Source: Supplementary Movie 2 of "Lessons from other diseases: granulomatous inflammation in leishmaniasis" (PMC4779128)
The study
A review of granulomas in leishmaniasis, centred on the liver of mice infected intravenously with Leishmania donovani. It includes intravital imaging of Kupffer cells, the resident macrophages of the liver, in living mice.

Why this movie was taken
It accompanies Fig. 1b and looks at the liver 2 h after intravenous injection of tdTomato-expressing L. donovani amastigotes. The mouse is an (mT/mG × LysMcre)F1 dual-colour reporter: Kupffer cells are green and the liver sinusoids are red. The parasites carry tdTomato, also a red fluorophore, so colour alone may not separate them from host red signal. The paper does not identify the small orange, yellow or whitish spots. Single panel, extended focus view of a time-lapse; the printed clock runs from 00:00:00 to about 00:21:00, read here as h:min:s (about 21 min). The clock starts with the recording, not at injection. No scale bar is visible in the supplied frames.

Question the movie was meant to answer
Where are the amastigotes relative to the Kupffer cells 2 h after injection, and what do the Kupffer cells do during the recording?

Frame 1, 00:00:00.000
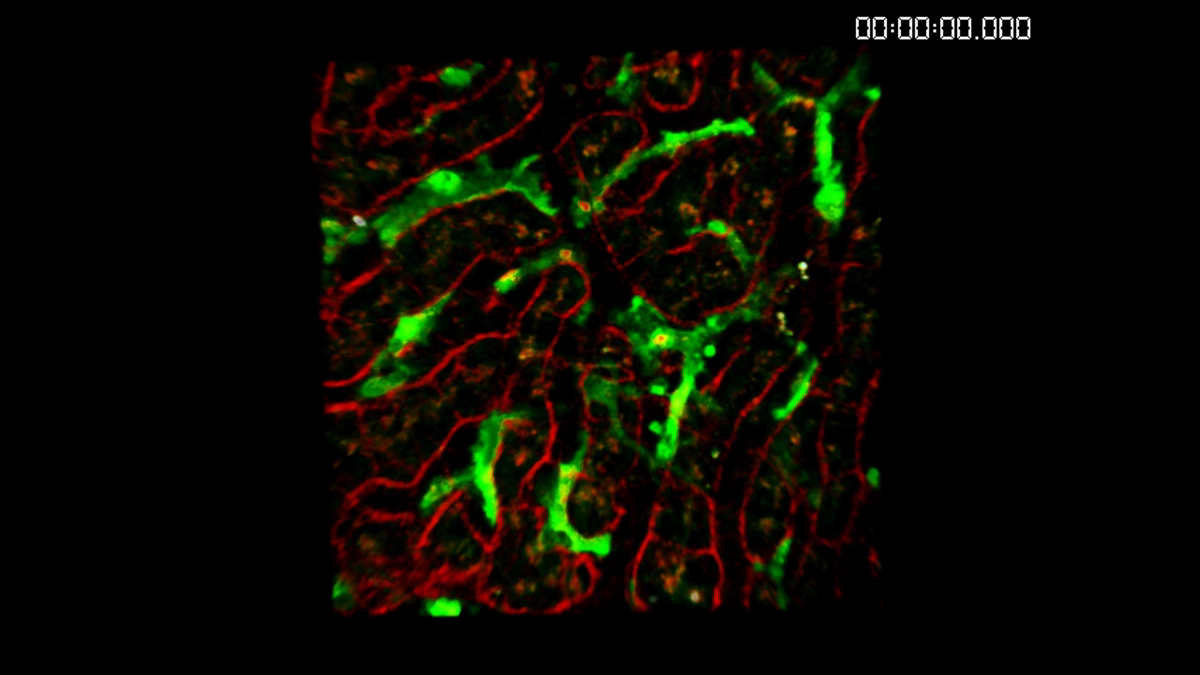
The liver is filtering blood through sinusoids, narrow channels whose endothelium keeps membrane Tomato and so outlines the plates of hepatocytes, which look mostly dark. In Kupffer cells, the resident macrophages, LysM-driven Cre has switched the reporter to membrane GFP. Kupffer cells are known to sit inside the sinusoids, where they catch particles from passing blood with scavenger, complement and other receptors. Injected amastigotes cannot swim, so flow must carry them to these cells. The recording asks where they are after 2 h and whether the macrophages that meet them move or reshape.

At the start, the Kupffer cells are spread along the vessels, some elongated and others branched with arms reaching into adjoining channels, a shape suited to sampling flow. Four compact, intense Tomato-range spots overlap Kupffer cells: one in the body of the branched central cell, one at the end of the long cell above it, and one at each end of the short cell left of centre. These are the best candidates for captured amastigotes, but host Tomato shares their spectrum, and an extended-focus view cannot separate inside from above or below. The dimmer granules scattered through hepatocyte areas are probably autofluorescence, and the bright broad-spectrum specks outside Kupffer cells remain unidentified. Small rounded GFP-positive bodies could be Kupffer cell parts or other LysM-lineage myeloid cells. A single frame cannot show uptake or movement.

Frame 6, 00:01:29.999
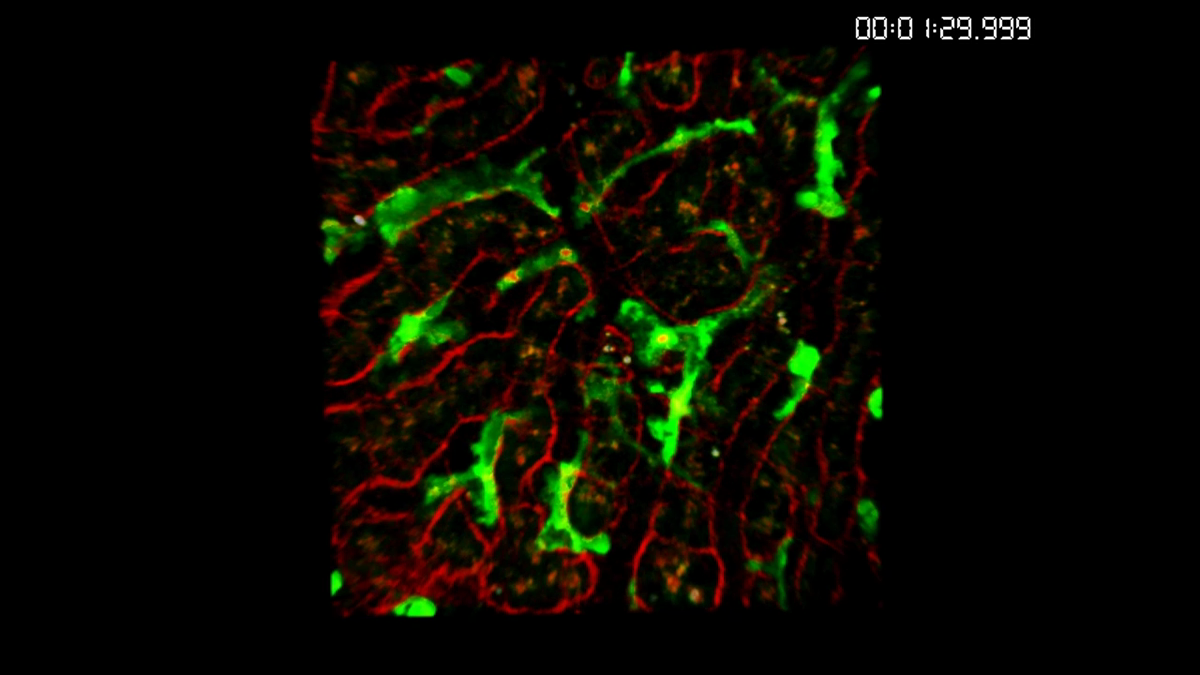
The Kupffer cells hold their places in the sinusoids while remodelling their margins, as anchored macrophages would by rebuilding actin at their edges. The branched central cell spreads a thin lobe and then draws it into a brighter, rounded, loop-like tip. This may be membrane ruffling or a phagocytic cup, but no particle is seen being engulfed.

A second, faster population now seems likely. A compact GFP-positive body shifts along the long Kupffer cell at upper left within 90 s, and a large round one appears against the slender cell on the right by about 1 min and stays. LysM-Cre also marks neutrophils and monocytes, so these are probably leukocytes crawling along the vessels, though rounding or a focus change could explain the second.

The intense Tomato-range spots keep their positions within the Kupffer cells, favouring captured amastigotes over passing ones. Some unidentified broad-spectrum specks vanish while others appear beside the central cell, so not all are fixed granules in the imaged plane.

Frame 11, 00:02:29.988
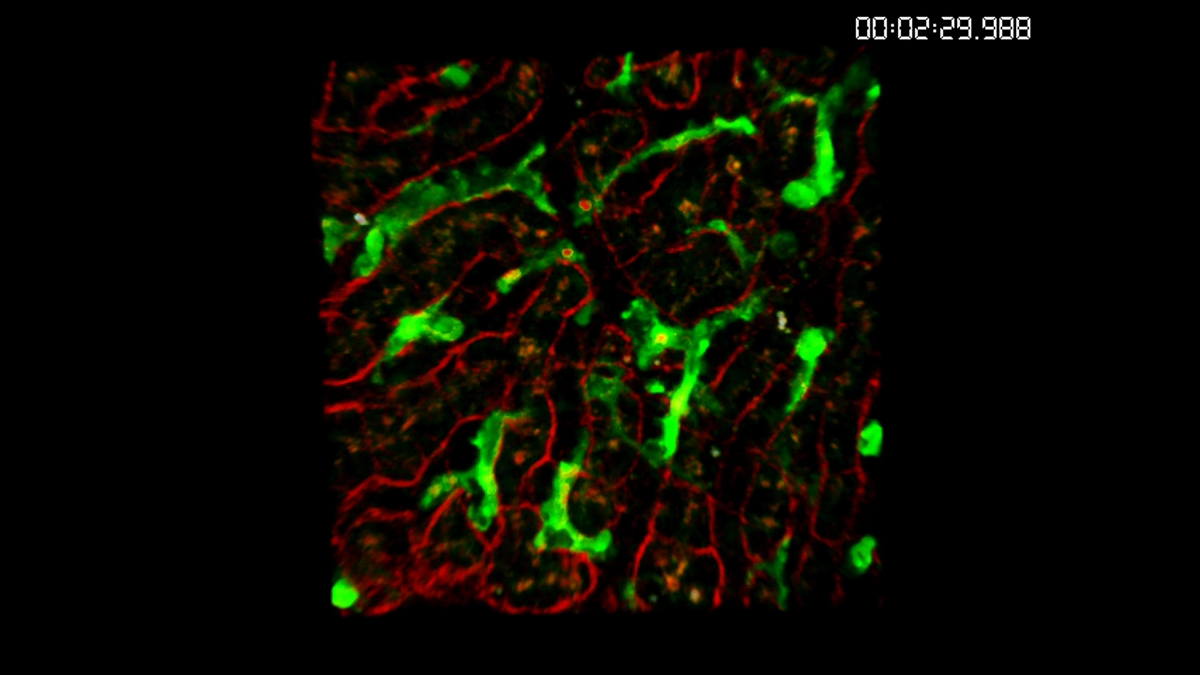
Some of the compact GFP-positive bodies are travelling through the sinusoids while the Kupffer cells stay anchored. Two at the right margin advance the same way by about a body length in a minute, and the one on the long upper-left Kupffer cell slides off its end and lengthens. The Kupffer cells and vessels barely shift, so tissue drift cannot explain this. Free blood flow would be far faster, so these are probably neutrophils or monocytes crawling on the vessel wall.

Other rounded bodies, beside the left-hand Kupffer cell and at the foot of the upper-right one, could be arriving leukocytes or rounded-up lobes.

The central Kupffer cell opens its loop-like tip into a ragged, ruffled edge and loses a side lobe from its lower arm. With no visible cargo, this favours ruffling over a phagocytic cup. Its Tomato-range spot stays in the cell body, as retained cargo would, though internalisation remains unproven.

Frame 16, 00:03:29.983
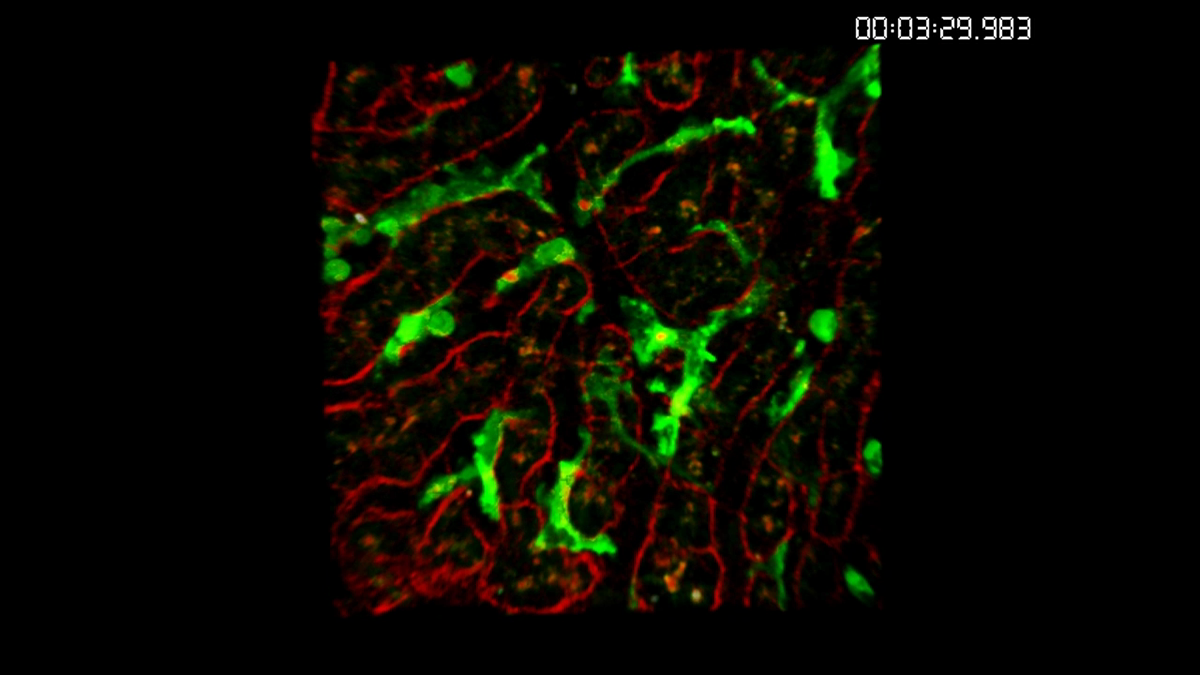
Rounded GFP-positive cells keep visiting and leaving the anchored Kupffer cells. The round body on the slender right-hand cell pulls away over the minute, uncovering a small GFP-positive piece that was already there before the body arrived. This favours a separate leukocyte over a rounded-up lobe, and the piece needs no shedding to explain it. The body moves opposite to the two still creeping along the right margin, so tissue drift cannot explain both, and crawling remains likely. In the last 30 s the body at the foot of the upper-right Kupffer cell disappears while a smaller bulge appears on that cell's opposite flank. It may have crossed the cell, though departure or retraction plus a new arrival would look the same.

An oval GFP-positive body appears over one end of the short Kupffer cell left of centre, where an intense, ring-like Tomato-range spot is no longer visible. It probably covers the spot; pickup or displacement is possible but not shown.

The central Kupffer cell keeps its spot while its lower arm becomes notched and lobed, consistent with continuing ruffling.

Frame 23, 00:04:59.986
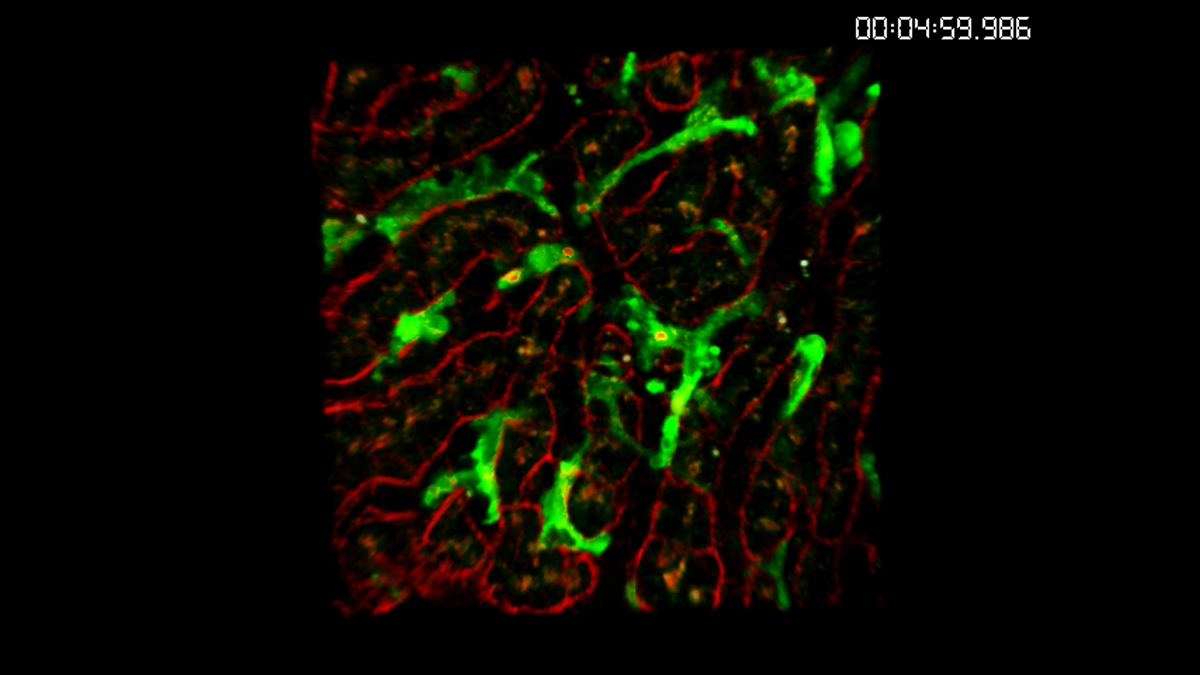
The mobile GFP-positive cells keep exchanging places around the anchored Kupffer cells, and some contacts are renewed. The round body beside the slender right-hand cell does not leave: within a minute it rejoins that cell's end and becomes its club-shaped head. A lobe on an unseen tether could do this, but the slender cell stood alone at the start, so a returning leukocyte fits better. The lower cell at the right margin reaches the field's edge and is gone by 5 min, as continued crawling predicts. By 4:00 a lobed body stands clear of the upper-right Kupffer cell where its flank had bulged, probably another leukocyte.

On the short Kupffer cell, the oval body is gone by 4:00 and the ring-like Tomato-range spot is back in place, so it was hidden rather than carried off. From 4:30 another rounded body sits on that cell without hiding it. The central cell also keeps its spot. Stable retention fits captured amastigotes but does not prove internalisation.

The central cell frays its upper-left lobe. The rounded GFP-positive piece beside its lower arm has stood apart since the start, so it is not newly shed; it may be a process that leaves the imaged depth. The long cell above gains a speckled GFP-positive sheet within 30 s, either a spreading lamella or an overlapping cell.

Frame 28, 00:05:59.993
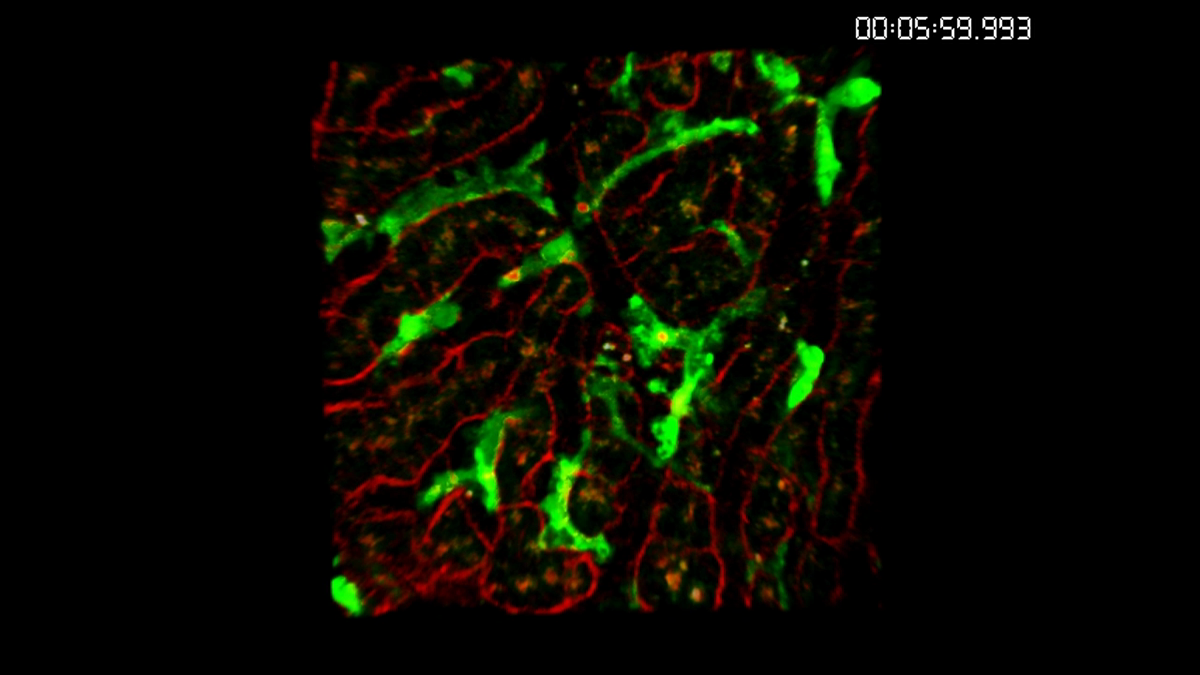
The mobile GFP-positive cells keep turning over around anchored Kupffer cells. The body beside the upper-right Kupffer cell elongates, then vanishes from its flank as a larger, brighter body appears at that cell's top in the last 30 s. It may have crawled there, or the small piece waiting at the field's edge may belong to an entering cell. Another bright body appears at the lower left corner, probably a newly arrived leukocyte.

The slender right-hand cell and its head become one bright, compact, bean-shaped outline. One contracting cell could do this, but so could the visitor lying along the slender cell, and the frames do not separate the two.

The long cell's speckled sheet rounds into a dome, then shifts back along it and fades, still fitting either an overlapping cell or a withdrawn lamella. The rounded body on the short cell shifts over its ring-like Tomato-range spot and largely hides it again. The central cell keeps its spot while its frayed lobe condenses to a bright tip and its lower arm swells into a knobbly foot, so it remodels without releasing this candidate parasite.

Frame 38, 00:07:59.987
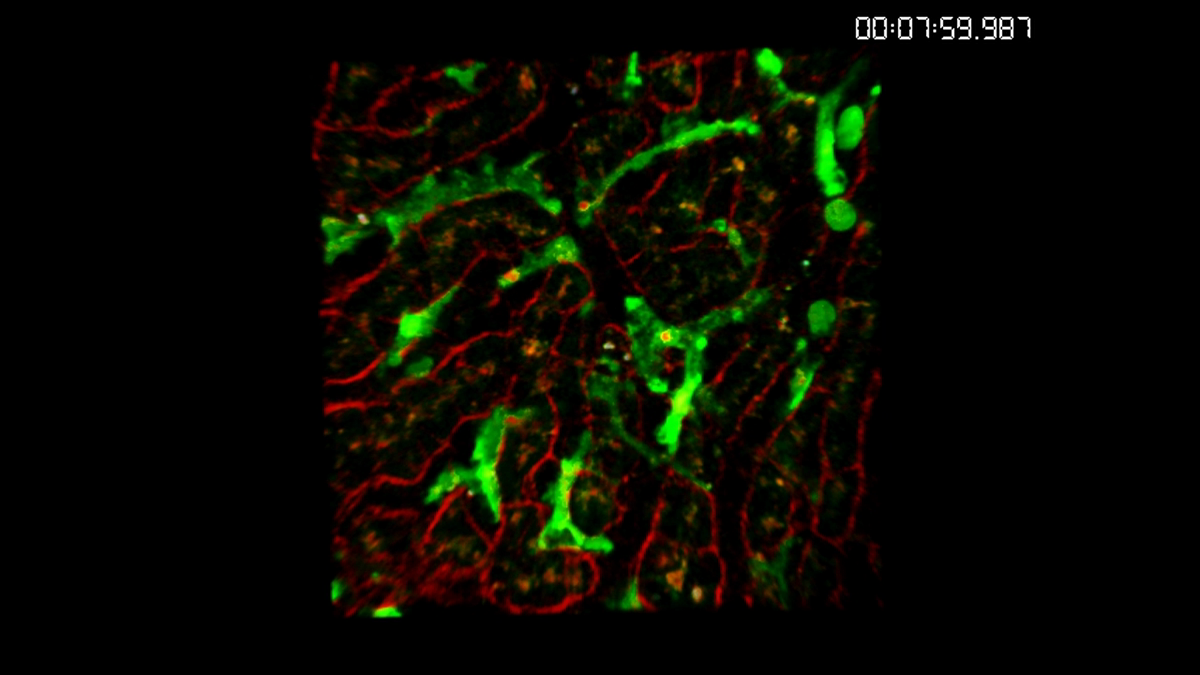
Leukocyte traffic continues around the anchored Kupffer cells. The compact head of the slender right-hand cell rounds up by 7:30; at 8:00 it is gone and a round GFP-positive body lies a short way along the channel. The slender cell stays behind, thin and dimmer, with the small piece beyond its end uncovered again. This favours a separate leukocyte that detached from a fixed cell.

Another round body appears in the channel below the upper-right Kupffer cell at 7:00. By 7:30 one sits against that cell's foot and stays, probably the same cell making contact. The bright body at that cell's top reaches the field's edge, then a stretched body extends back down, and by 8:00 an oval one lies along the flank, probably the same cell returning. These are probably neutrophils or monocytes, but what stops them is unknown.

The central Kupffer cell slims its knobbly foot, and its left lobe spreads down to touch the small separate piece, which does not itself move. The cell's Tomato-range spot persists. The short cell's ring-like spot reappears at 6:30, then is largely obscured by speckled GFP signal by 8:00, again fitting concealment rather than transport.

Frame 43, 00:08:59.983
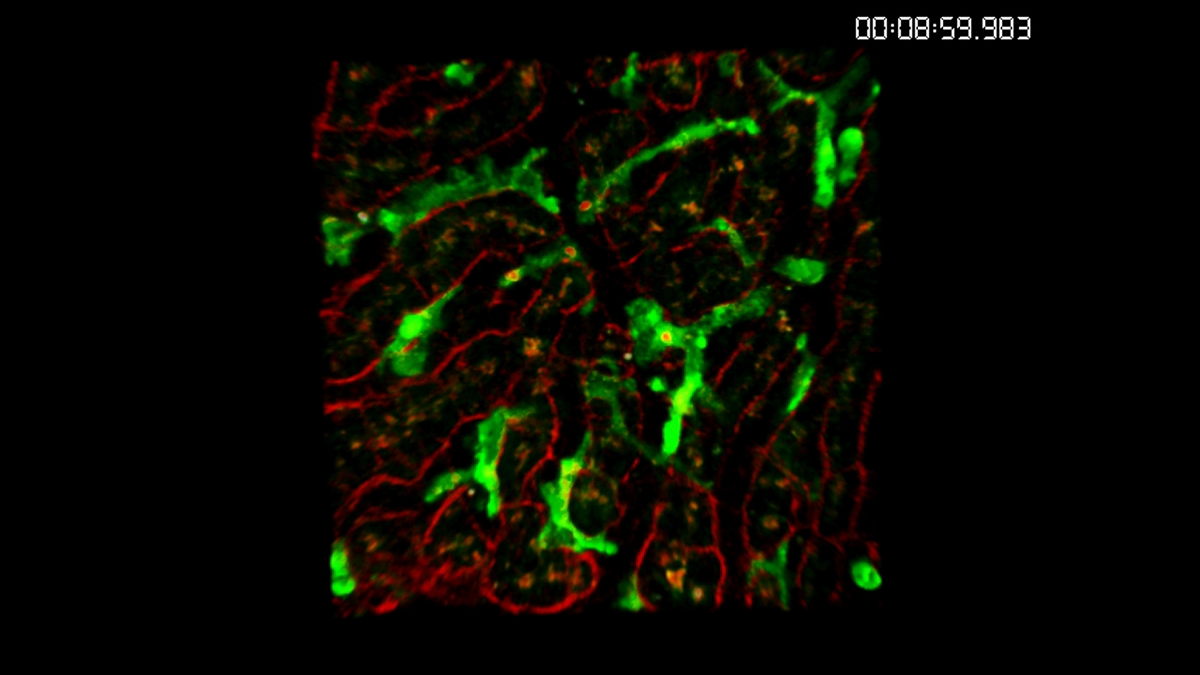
Leukocyte traffic continues, and at least one cell switches from rounded to crawling shape. Of the two round GFP-positive bodies near the right-hand channels, neither is in place at 8:30. A single polarised cell lies between their former positions, then advances narrow end first toward the central Kupffer cell's right arm. Either could be its source, so the other has probably left the imaged depth or field. The body beside the upper-right Kupffer cell stretches and pinches into two lobes, as if squeezing along the vessel, while another appears at the lower right edge. A round body also appears beside the left-hand Kupffer cell by 9:00.

The short Kupffer cell's speckled covering disappears, uncovering its ring-like Tomato-range spot in its old place, with a second spot still at the opposite end. This further supports stationary cargo beneath a transient cover, without proving internalisation.

The central Kupffer cell swells its upper-left lobe and keeps its spot in the cell body. The lobe draws back from the small GFP-positive piece, which stays where it has been since the start.

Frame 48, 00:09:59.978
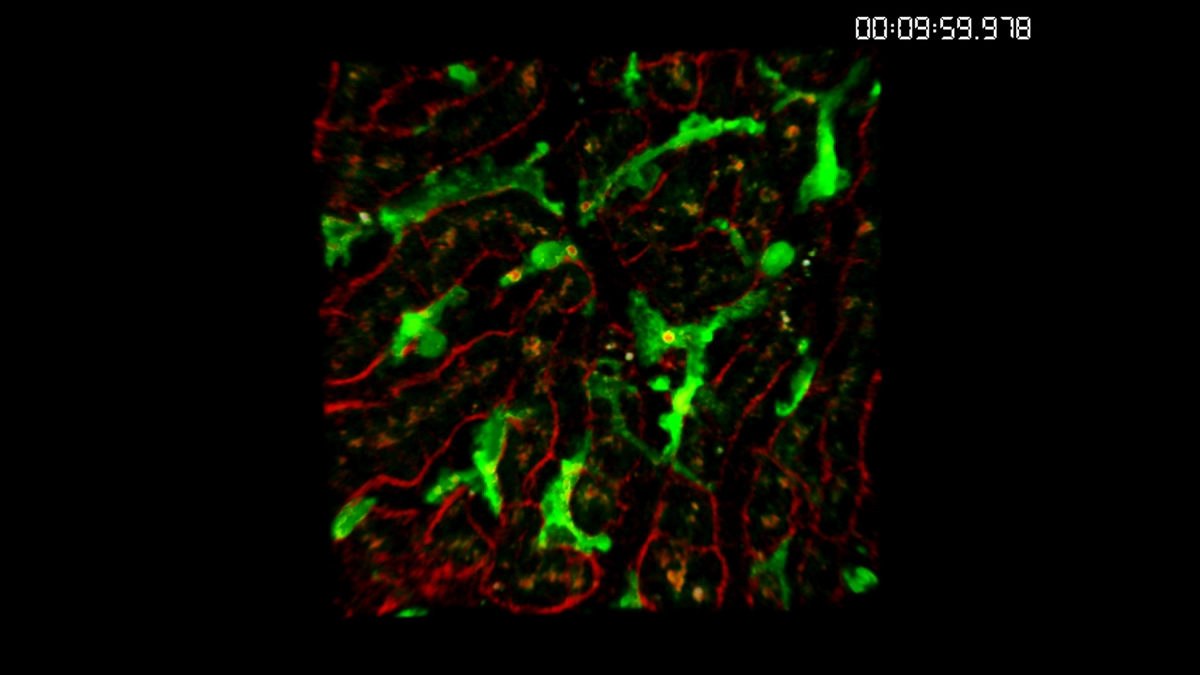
Crawling leukocytes pause or turn beside Kupffer cells that remain anchored. The polarised cell nearing the central cell's right arm shortens by 9:30 and is rounded by 10:00, having moved only slightly, as if it lost front-rear polarity and stopped; the cause is unknown. The bright lower-left cell instead advances about a body length and elongates obliquely, probably following a channel. Beside the upper-right Kupffer cell, the two-lobed body becomes a single oval, then is no longer distinct as that cell's foot broadens. It may now overlap the foot, or have left.

A round GFP-positive body settles on the short Kupffer cell between its two Tomato-range spots, and both stay visible in place. This visitor neither hides nor displaces them, further supporting stable retention, though not proving uptake.

The central cell also keeps its spot while its upper-left lobe narrows and its lower arm briefly forms a hook, then side buds. The long cell above extends a thin, lobed sheet. With no visible cargo entering, these look like continued ruffling and probing.

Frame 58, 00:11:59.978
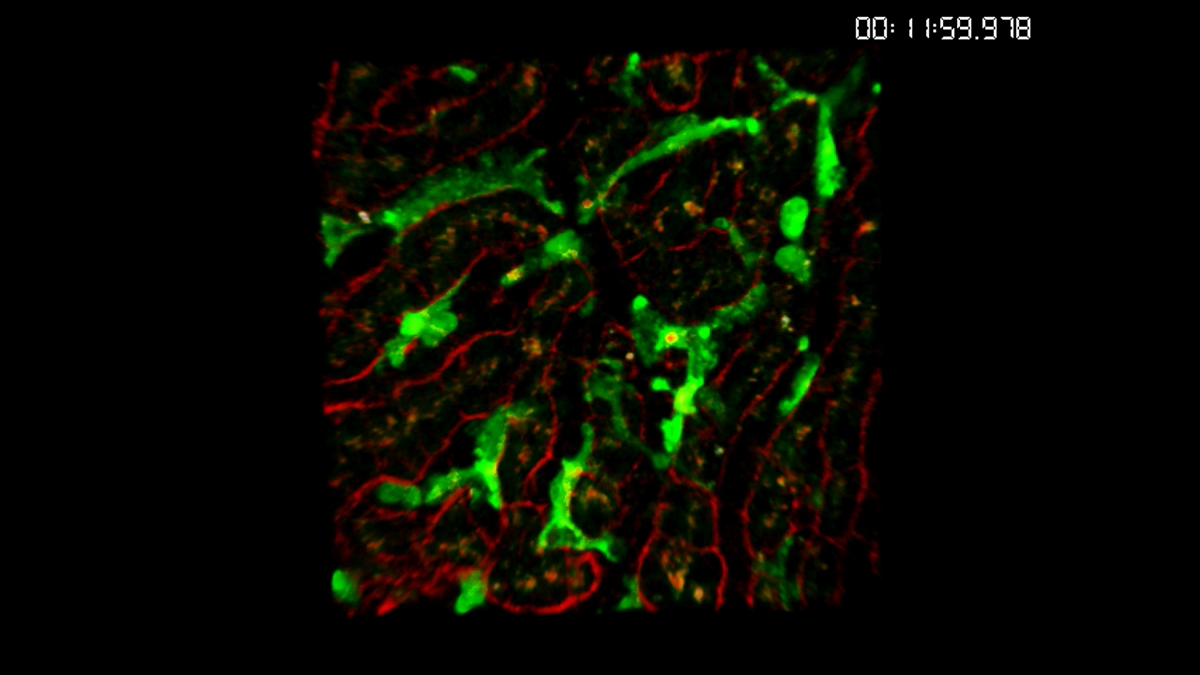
Crawling leukocytes make brief contacts with anchored Kupffer cells, then move on. The rounded body near the central cell's right arm elongates against its tip by 10:30, forms a club-like end at 11:00, then rounds up, separates and moves toward the upper-right Kupffer cell by 12:00. Its stop was therefore temporary, and a fused-looking outline does not make it part of the Kupffer cell. Meanwhile an oval body emerges from the upper-right cell's broadened foot and detaches, supporting overlap rather than departure. The two now lie together in the channel; what draws them there is unknown.

The lower-left crawler advances until it nearly meets a Kupffer cell's arm, while other bodies enter from the lower edges.

The central cell condenses its upper-left lobe into a bright knob but keeps its Tomato-range spot throughout that contact, so no handover is seen. Measured against the surrounding vessels, that spot has crept about half its own width toward the cell's branch point since about 6:30, as slow transport of a retained vacuole or reshaping of the cell body could do. On the short cell, the visitor shifts toward one end and partly obscures that spot, probably by overlap. The long cell's thin sheet largely withdraws, fitting transient probing.

